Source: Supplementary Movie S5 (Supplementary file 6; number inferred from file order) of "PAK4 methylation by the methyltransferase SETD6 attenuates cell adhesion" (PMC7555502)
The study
The authors ask whether methylation of the kinase PAK4 at lysine 473 by the methyltransferase SETD6 affects adhesion and movement of human breast adenocarcinoma cells. They compare MDA-MB-231 cells stably expressing empty plasmid, Flag-PAK4 wild-type, or Flag-PAK4 K473R, which SETD6 cannot methylate at that site.

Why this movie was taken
It belongs to the single-cell migration assay. Cells were plated sparsely, serum starved overnight, then given complete medium with Hoechst (DNA stain) and imaged every 5 min for 4 h with a 20x objective. The single panel shows a greyscale brightfield view. The thin multicoloured line is a TrackMate (Fiji) track overlay, not a cell structure; it is drawn in full in both the first and last frames, and its colour code is not explained. No clock, scale bar or label is visible in those frames. Which of the three cell lines is shown is not stated; K473R is possible if the movies are ordered in pairs, but this is unsure.

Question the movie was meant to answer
How does an individual cell of this line move, and what shape does it take, over the recording?

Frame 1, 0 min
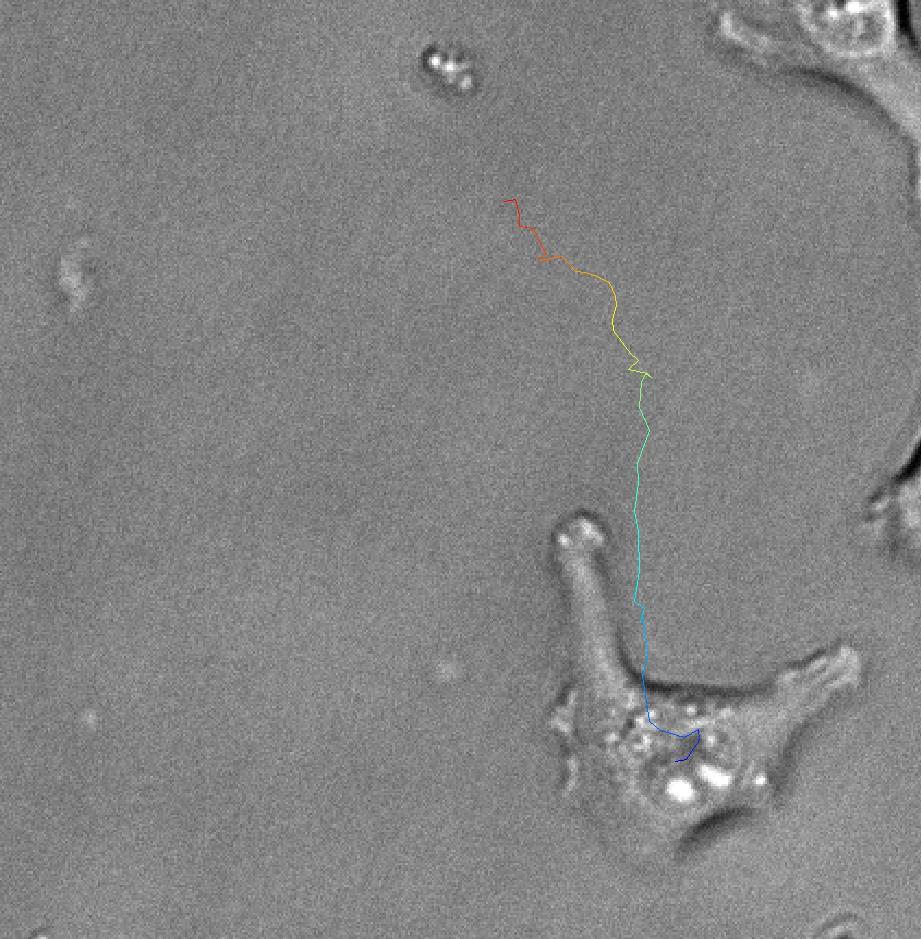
This is a lone MDA-MB-231 breast adenocarcinoma cell, a mesenchymal type that crawls by pushing out actin-rich protrusions, anchoring them through integrin adhesions, pulling its body forward with actomyosin and releasing its rear. In other work, PAK4, a kinase acting downstream of Cdc42, regulates both actin, through LIMK and cofilin, and the turnover of paxillin-containing adhesions. The experiment asks whether SETD6 methylation of PAK4 at K473 alters this cycle; which PAK4 version this cell carries is not stated. Serum has just been restored after overnight starvation, which probably stimulates motility.

The cell is already attached and spread, but its polarity looks divided. It extends one long arm with a thick, knobbed tip and a second, broader arm with a ridged end, while small ruffles fringe the flank beside the first arm. The smooth inward-curving edge between the arms suggests cortex under tension between two anchored sites. Bright granules or vesicles crowd the central body. The cell touches no visible neighbour, so contact is unlikely to be steering it now.

The precomputed track has one end over the cell body, presumably its start, and passes between the arms, predicting a largely directional journey. A single still frame cannot yet show which protrusion is advancing or retracting.

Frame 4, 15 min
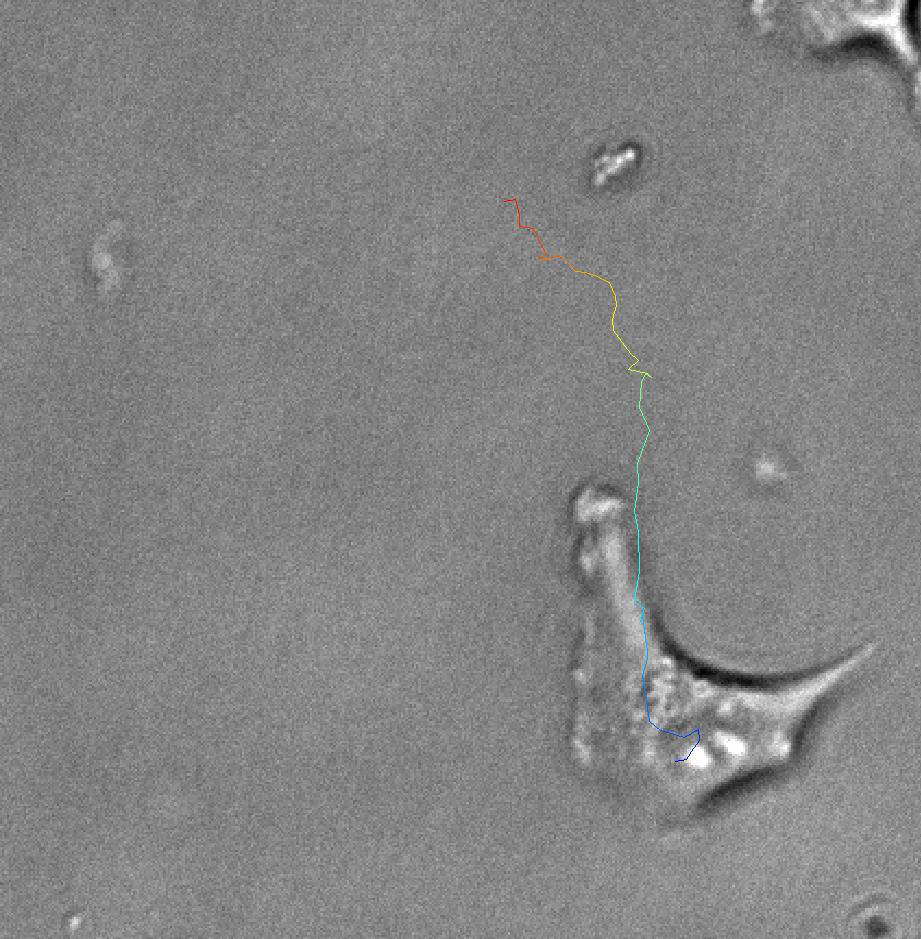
The cell is resolving its divided polarity: it gives up the second arm as a leading edge and builds a broad front on the opposite flank. The second arm's ridged end collapses to a small knob by 5 min, then narrows to a thread by 15 min. Relative to the drifting field, its tip holds until 10 min and slips back only slightly by 15 min, so adhesions probably still hold most of the load while actomyosin draws out the cytoplasm, turning it into a tail. The edge between the arms bows more deeply inward, as expected if contractile tension is rising against two anchored ends.

Meanwhile, the patchy flank ruffles become a nearly continuous ruffling margin by 5 min. Thin lamella then extends alongside the first arm, reaching close to its tip, probably through Rac-driven branched actin. Reduced contraction there could also contribute.

The granular body has translocated little: neighbouring objects shift similarly, showing field drift, so the track's opening hook overstates crawling. The front-rear axis is forming before substantial body movement.

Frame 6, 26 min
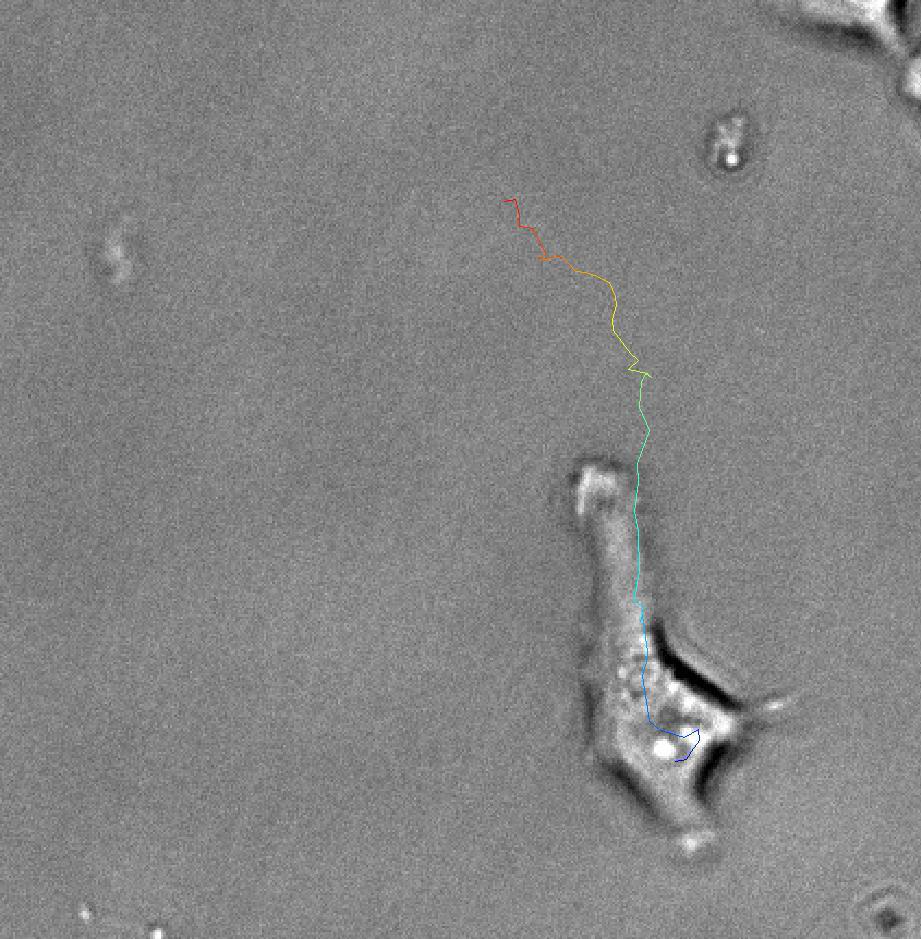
The cell releases its tail and takes on a bipolar shape. The tail is already pulling back by 20 min, covering about two-fifths of its retreat, then withdraws faster to a short, beaded stub by 26 min, probably as its last adhesions fail under actomyosin tension; loss of that anchor also explains why the curved edge straightens. The granular body moves away from the yielding tail, against the slight field drift and more than four times as fast as in the first 15 min, so real translocation starts as the tail gives way. Darker, thicker margins suggest that the body is rounding up as it shortens.

The broad flank lamella does not last, correcting my earlier reading of it as the new front: it breaks into ruffles by 20 min and is largely withdrawn by 26 min, probably because its adhesions did not mature. A crescent ruffle opens at the pole opposite the first arm, but soon narrows to a knobbed process. The first arm persists, its tip reshaping into a hooked ruffle with little net advance, making it the likeliest leader.

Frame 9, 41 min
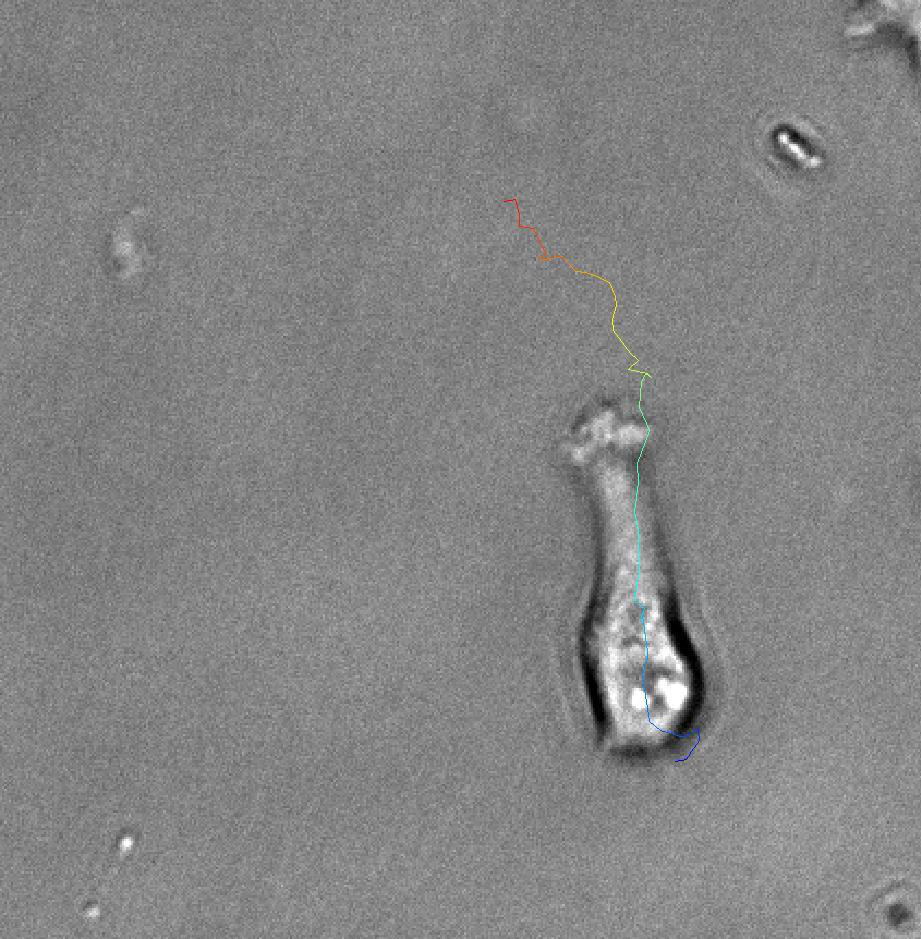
The cell commits to one axis, completing the polarity choice that began with tail release: the first arm leads and everything opposite it becomes rear. Its tip opens into a crescent ruffle by 31 min and keeps advancing to a broad, lobed ruffle at 41 min, consistent with Rac-driven branched actin renewing the front and supporting the earlier call that this arm would lead.

The rear follows abruptly. Its trailing process barely moves until 31 min, then by 36 min it collapses to a short edge bowed inward between two corners, probably the last rear adhesions, and by 41 min this edge is blunt. The old tail stub is absorbed too. This pause and snap suggests rear adhesions yielding under actomyosin tension.

The granular body then moves into the base of the arm, well beyond the slight field drift, so this is real translocation along the track. Thicker margins suggest that the rear has rounded and thickened, giving a club shape.

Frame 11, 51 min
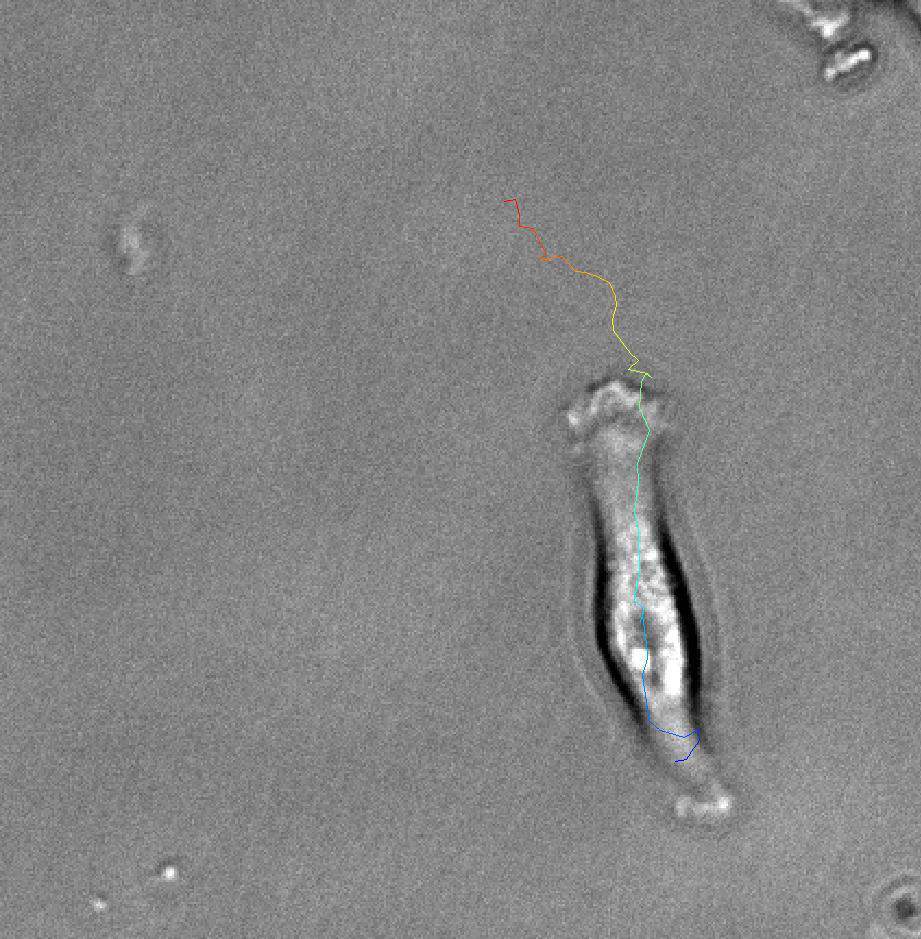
The cell reopens its rear as a second protruding end, so my call that it had committed to one axis was premature. The blunt rear of 41 min narrows and puts out a faint process by 46 min, and by 51 min this is a short stalk with a bar-like ruffle, reaching well past the former rear edge. That outward growth makes it a new protrusion rather than a tail left behind by the advancing body. Local contractility may have fallen after the rear snap, letting Rac-driven actin restart: in other MDA-MB-231 cells, waves of Rho GTPase activity reaching the rear bring spells of low RhoA there [PMC7380942]. Lower membrane tension is a less certain cause, since in other cancer cells it raises RhoA and contraction at the rear [PMC6863396]. Retraction fibres left on the substrate may also guide the process.

The leader remains dominant. Its ruffle advances by 46 min, then largely holds position while the arm behind it thickens. Granular cytoplasm flows into the arm, and the bright vesicles move forward fastest before 46 min, with little field drift. Pulled between two ends, the club-shaped body slims into a spindle.

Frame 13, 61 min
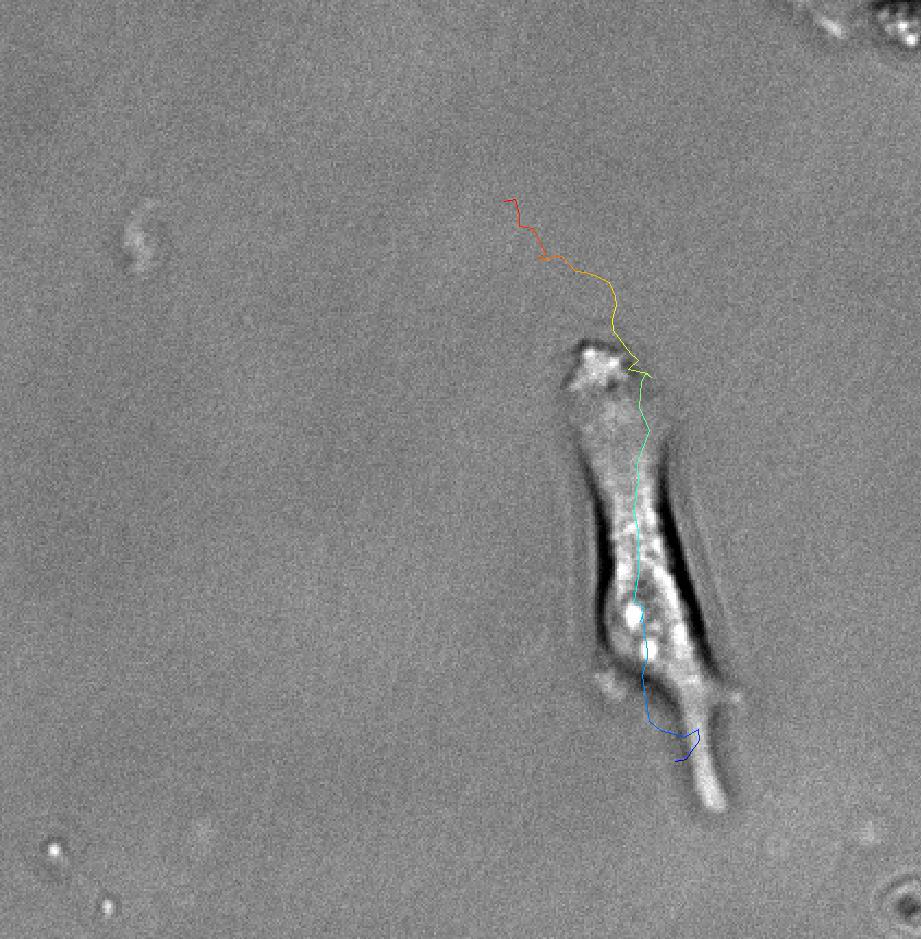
The cell's second end stops behaving as a front and becomes an anchored tail, so the competition that reopened at 51 min swings back to the original leader. The rear bar-like ruffle collapses to a blunt tip by 56 min, and by 61 min its stalk has thinned to a rod. The tip stays almost in place, so adhesions probably hold it while actomyosin pulls cytoplasm out of the stalk into the body.

The leader breaks its broad ruffle into patches at 56 min, then gathers it into a compact ruffle farther forward on one corner, with thin lamella behind. Bright vesicles move forward mainly before 56 min, then nearly stall, while an oval clear zone, probably the nucleus, stays in the rear half. Nuclear bulk and tail adhesion may be slowing the body.

Small new ruffles sprout on both sides of the tail's base by 61 min, suggesting that rear protrusive activity is not fully suppressed.

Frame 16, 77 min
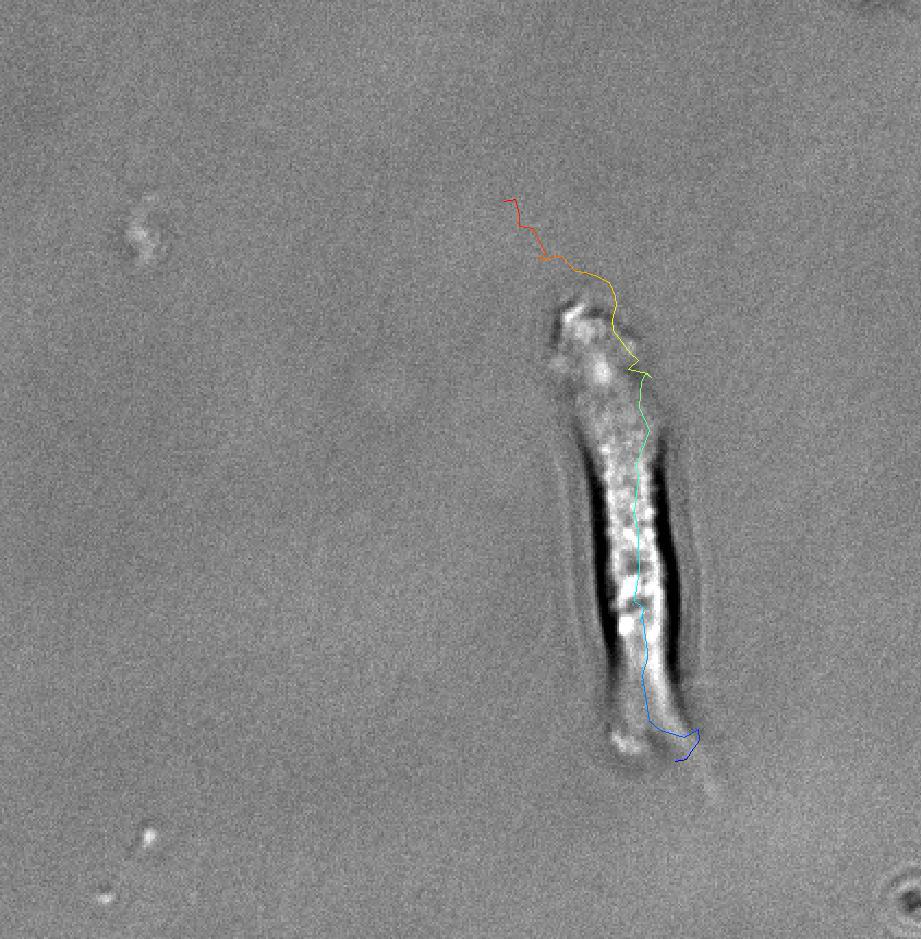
The cell releases its tail, but replaces it with new protrusion from the same end, so rear protrusion is still not suppressed and the leader has not won outright. The tail rod collapses to a thin remnant by 66 min and is no longer distinct at 71 min, probably because its last adhesions failed under actomyosin tension. Meanwhile, one of the small ruffles at its base pushes backward, fastest before 66 min, and becomes the edge of a rear foot. By 77 min the other rear corner has also lengthened, and a faint strand runs from it toward the old tail tip. This may be fresh extension along retraction fibres, or leftover fibre.

The leader advances throughout, opening a crescent ruffle at 71 min that breaks up again by 77 min. The bright vesicles move forward modestly, beyond the slight field drift, and the rear half slims into a near-parallel column as granular cytoplasm spreads along it. Tension between the two ends probably draws the body out and limits its translocation.

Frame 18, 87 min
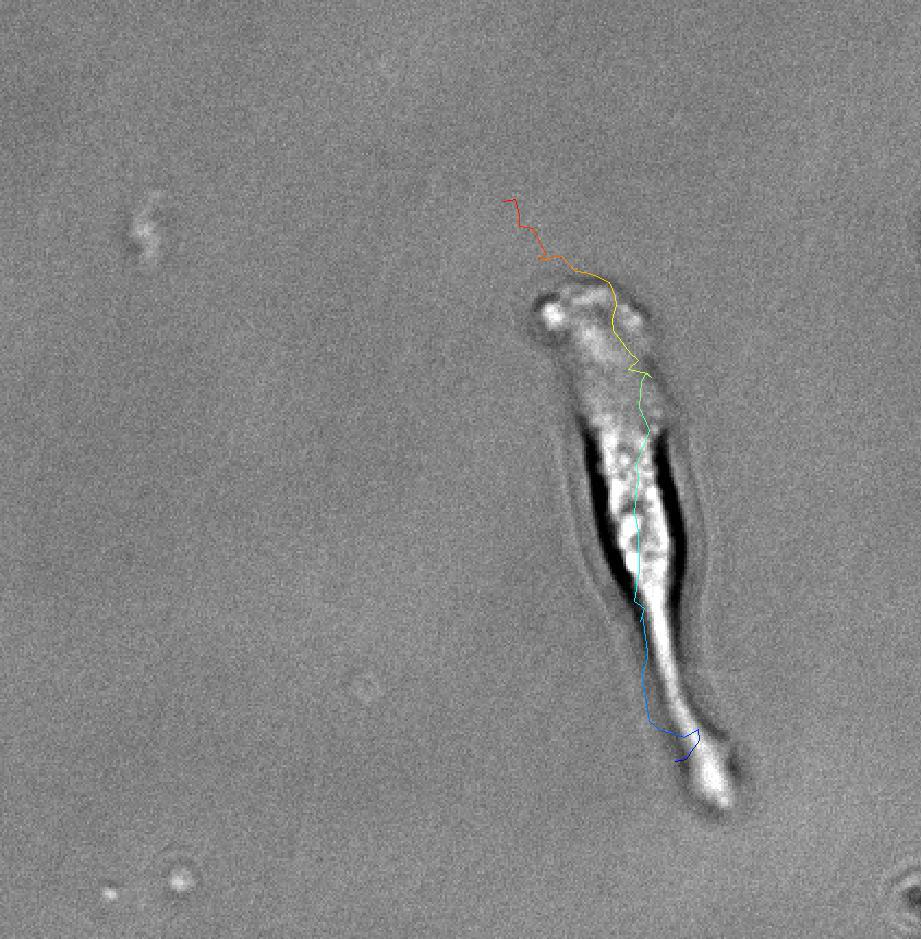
The cell runs its rear cycle again: protrusion, conversion to an anchored tail, then body advance. By 82 min, the rear foot with the bright edge has been withdrawn, while the other rear corner pushes out along the faint strand seen at 77 min and ends in a small, patchy ruffle. That favours fresh growth along the strand, probably a retraction fibre or thin membrane remnant from the old tail that still offers adhesion sites.

By 87 min, the ruffle has collapsed into a compact teardrop and the stalk has thinned to a rod, while its tip has hardly moved. Adhesions probably hold the tip as actomyosin squeezes cytoplasm forward. The bright vesicles advance well beyond field drift, mostly after 82 min, so the body is gaining ground before the tail lets go.

The leader meanwhile opens into a broad crescent ruffle with flatter lamella behind it, probably through renewed branched actin assembly. This restores a clear front-rear shape, but past reversals make its persistence uncertain.

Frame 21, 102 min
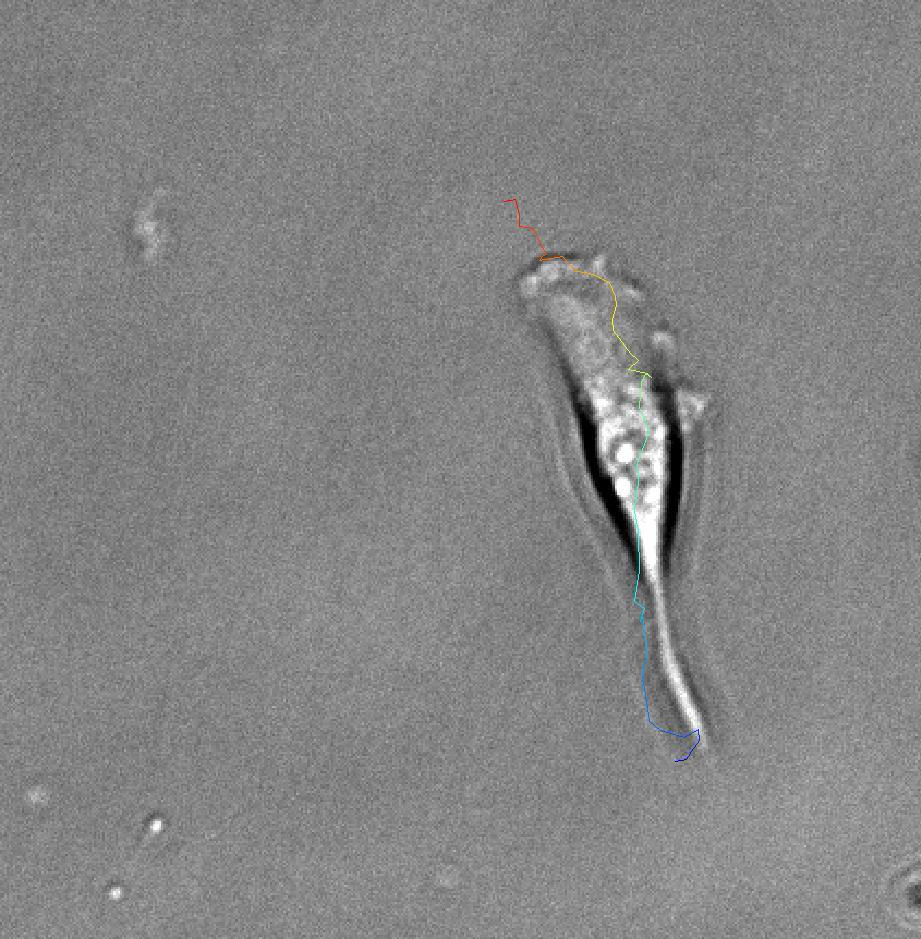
The cell completes the advance phase of this cycle with its rear largely quiet: the body moves into the lamella while the tail drains, then begins to let go. The bright vesicles advance steadily through the interval, with negligible field drift, and gain more ground than the leading edge. The gap between front and body therefore shortens, as expected if actomyosin is pulling the body toward a well-anchored front.

The tail tip holds until 92 min, then slides forward at 97 and 102 min as its teardrop swelling empties and the stalk becomes a thread. This is gentler than the earlier rear collapses and suggests that adhesions are peeling or slipping gradually.

The leader advances most between 92 and 97 min, with ruffles spread across its rim. New protrusion appears on one flank: small ruffles by 97 min, then a triangular one beside the granular body at 102 min. Extra protrusive activity, probably Rac-driven, thus persists, but along the side rather than at the tail.

